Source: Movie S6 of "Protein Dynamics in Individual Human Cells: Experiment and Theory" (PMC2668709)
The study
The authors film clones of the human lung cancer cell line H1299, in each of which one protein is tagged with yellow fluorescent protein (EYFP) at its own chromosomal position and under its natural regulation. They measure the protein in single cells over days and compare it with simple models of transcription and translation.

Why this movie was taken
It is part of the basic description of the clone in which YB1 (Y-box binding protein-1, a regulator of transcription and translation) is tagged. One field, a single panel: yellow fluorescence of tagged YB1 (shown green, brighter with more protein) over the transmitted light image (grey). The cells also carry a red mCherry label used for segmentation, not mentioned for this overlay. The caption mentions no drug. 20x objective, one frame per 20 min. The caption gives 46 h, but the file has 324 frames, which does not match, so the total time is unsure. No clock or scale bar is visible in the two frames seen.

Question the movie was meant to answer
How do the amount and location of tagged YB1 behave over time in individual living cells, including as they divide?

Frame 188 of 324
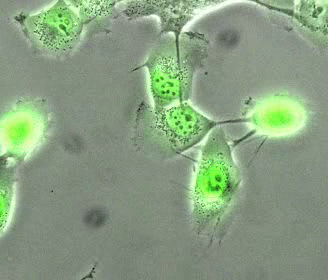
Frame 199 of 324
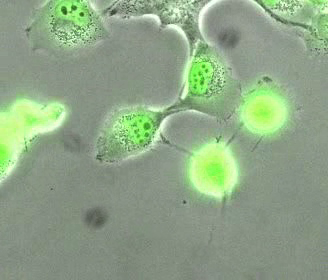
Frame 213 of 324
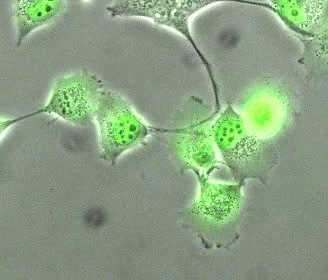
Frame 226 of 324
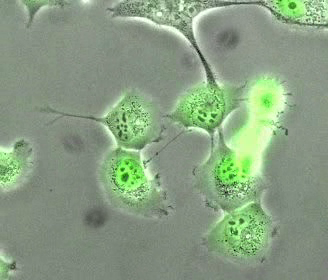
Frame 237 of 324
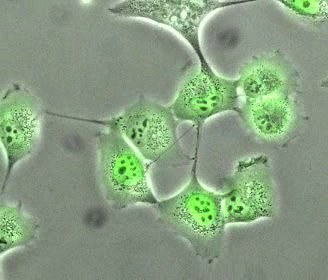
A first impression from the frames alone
A cell stays rounded for about 35 frames with its YB1-rich nucleus intact, then divides. Seen: this cell is round by about 185-188, and the notes record a compact YB1 core until shortly before cleavage near 223. Its sister was still spread at 188, released YB1 at about 199 and cleaved by 204. Release to cleavage took about six frames in the delayed cell, close to the others, so the delay lies almost wholly before release. Established: a spindle-checkpoint delay comes after nuclear envelope breakdown, so it would not hold YB1 in a compact nucleus. Inference: cortical rounding became uncoupled from nuclear entry, perhaps through a reversible late G2 or prophase hold or partial Cdk1 activation. Rounding for another reason, such as loss of adhesion, is also possible.

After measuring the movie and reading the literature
Cell balls up early, nucleus intact, then divides
One of seven scored dividing cells in this movie drew itself into a ball about 36 frames (probably 4 to 5 hours) before its nuclear YB1 spilled out, then divided after the usual short interval; the other cells with a measurable lead did so by 1 to about 12 frames.

What cannot be tested comes first: no chromatin, lamina, cyclin, Cdk1 or adhesion marker is available, so the cause is inference. The striking value rests on 1 of 7 scored cells.

The observation itself holds. The separate phase (S4) and YFP (S5) movies of this field remove the worry that the phase halo tints the overlay. In phase the focal cell is spread at frame 176 and a bright ball by 181-182. In YFP alone YB1 stays in a compact core until 216, then fills the cell at 217; it cleaves at 223. In that step half-maximum area rises from 1097 to 1372 pixels and the clipped peak falls from 245 to 221, while total signal rises 7%. Protein was redistributed, and equally round cells after release lack the saturated core. I infer envelope breakdown.

The delay lies before release. Release to cleavage took 6 frames, against 3-5 in six other cells. Rounding led release by 36 frames here, by 1-2 in cell D below, 4-7 in C, 5 in G, 9-10 in B and about 8-12 in F (by eye). A could not be used. With a stricter halo threshold the focal lead is 16 frames. One PRC1-clone cell led by about 15 frames after a partial rounding and re-spreading, and one ANLN-clone cell by roughly 8-12 (by eye). The focal cell is therefore extreme, and an unbroken continuum is not shown.

Several measurements limit the claim. The ball was stretched by tethers at first and oval again at 206-214. Bright-body area varied from 1211 to 1839 pixels before release; growth to 1902 at 217 had begun at 216. So a last enlargement occurs around release, but I do not claim exact coincidence, nor that cortical rounding was fully uncoupled from nuclear entry.

The clock is uncertain: captions, Text S1 and frame count disagree. The cycle length and stated 46 h imply 6-8.5 min per frame, making the lead about 3.6-5 h.

Best reading: adhesion loss and contraction in late G2 or prophase, long in this cell, then normal mitosis. Adhesion loss hours before mitosis is established in HeLa; rounding normally begins minutes before envelope breakdown. A spontaneous prophase-like hold, like that under PLK1 inhibition, or mechanical retraction by neighbours, is not excluded. A spindle-checkpoint delay is unlikely. The passages and figures I opened (Figs 1 and S2) do not report this cell's behaviour. I score it as one clear single-cell example of a known kind.

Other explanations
(1) A true late-G2/prophase hold with partial Cdk1 activation, about 22%. For: the isolated value; such a state with early rounding is known under PLK1 inhibition (PMC11962124); E cleaves about 20 frames after D. Against: no drug and no condensation marker; E-D sisterhood and common birth near frame 28 were followed by eye only, and ordinary asynchrony would give the same lag. (2) Mechanical retraction unrelated to the cell cycle, about 17%. For: tethers to neighbours at 181-192, shape changes when they go, oval shape again when it meets a neighbour. Against: it stays balled over 20 frames after the tethers go, then divides. Cannot be excluded. (3) Envelope already broken, core = YB1 around chromosomes or thickness, under 5%: one-frame peak drop with area rise and little change in total; post-release spheres of E and D lack the saturated core; bilobed core just before release. No lamina or chromatin marker, so not absolutely excluded. (4) Spindle-checkpoint delay, under 3%: 6 frames after release, against 3-5 elsewhere. (5) Overlay, splice or focus artefact, under 2%: S4 and S5 agree.

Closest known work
Nearest opened: PMC11962124 (passages). PLK1-inhibited HeLa cells stay in a prophase-like state with intact envelope and try to detach and round 1-2 h before NEBD, some re-attaching. Same: early rounding with intact nucleus. Differs: drug, HeLa, with chromatin and actin markers. PMC6122981 (passages): adhesion complexes disassembled several hours before mitosis. Same: hours-early loss of adhesion; differs: adhesion area, not balling timed against nuclear release. PMC3763371 (passages): rounding begins about 6 min before NEBD in HeLa. Same order; differs: minutes, not hours. PMC9106588 (search abstract only, not opened): CDK1-cyclin B1 drives adhesion disassembly at mitotic entry. Left as new: one untreated H1299 cell with an hours-long balled stage before nuclear release.

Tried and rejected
Not possible in these data: tests with chromatin, lamina, cyclin B1, Cdk1 or adhesion markers, which any cause needs. Ring texture as a test for a residual lamellar skirt: inconclusive in E (8.4 to 4.0 at 216-217, but as low as 4.2 earlier). 'Final size step exactly at release': weakened, since area already rose at 216 in E and at 192 in F (release 193). Halo as an absolute scale: in B and C halo fraction fell at release (mask growth), so onset by halo is approximate. Blob detection on overlays S6 and S9 failed or fragmented; absence there counts for nothing. Automatic release scoring failed for F and H. Low-threshold YFP area: blur- and neighbour-dependent, not used.

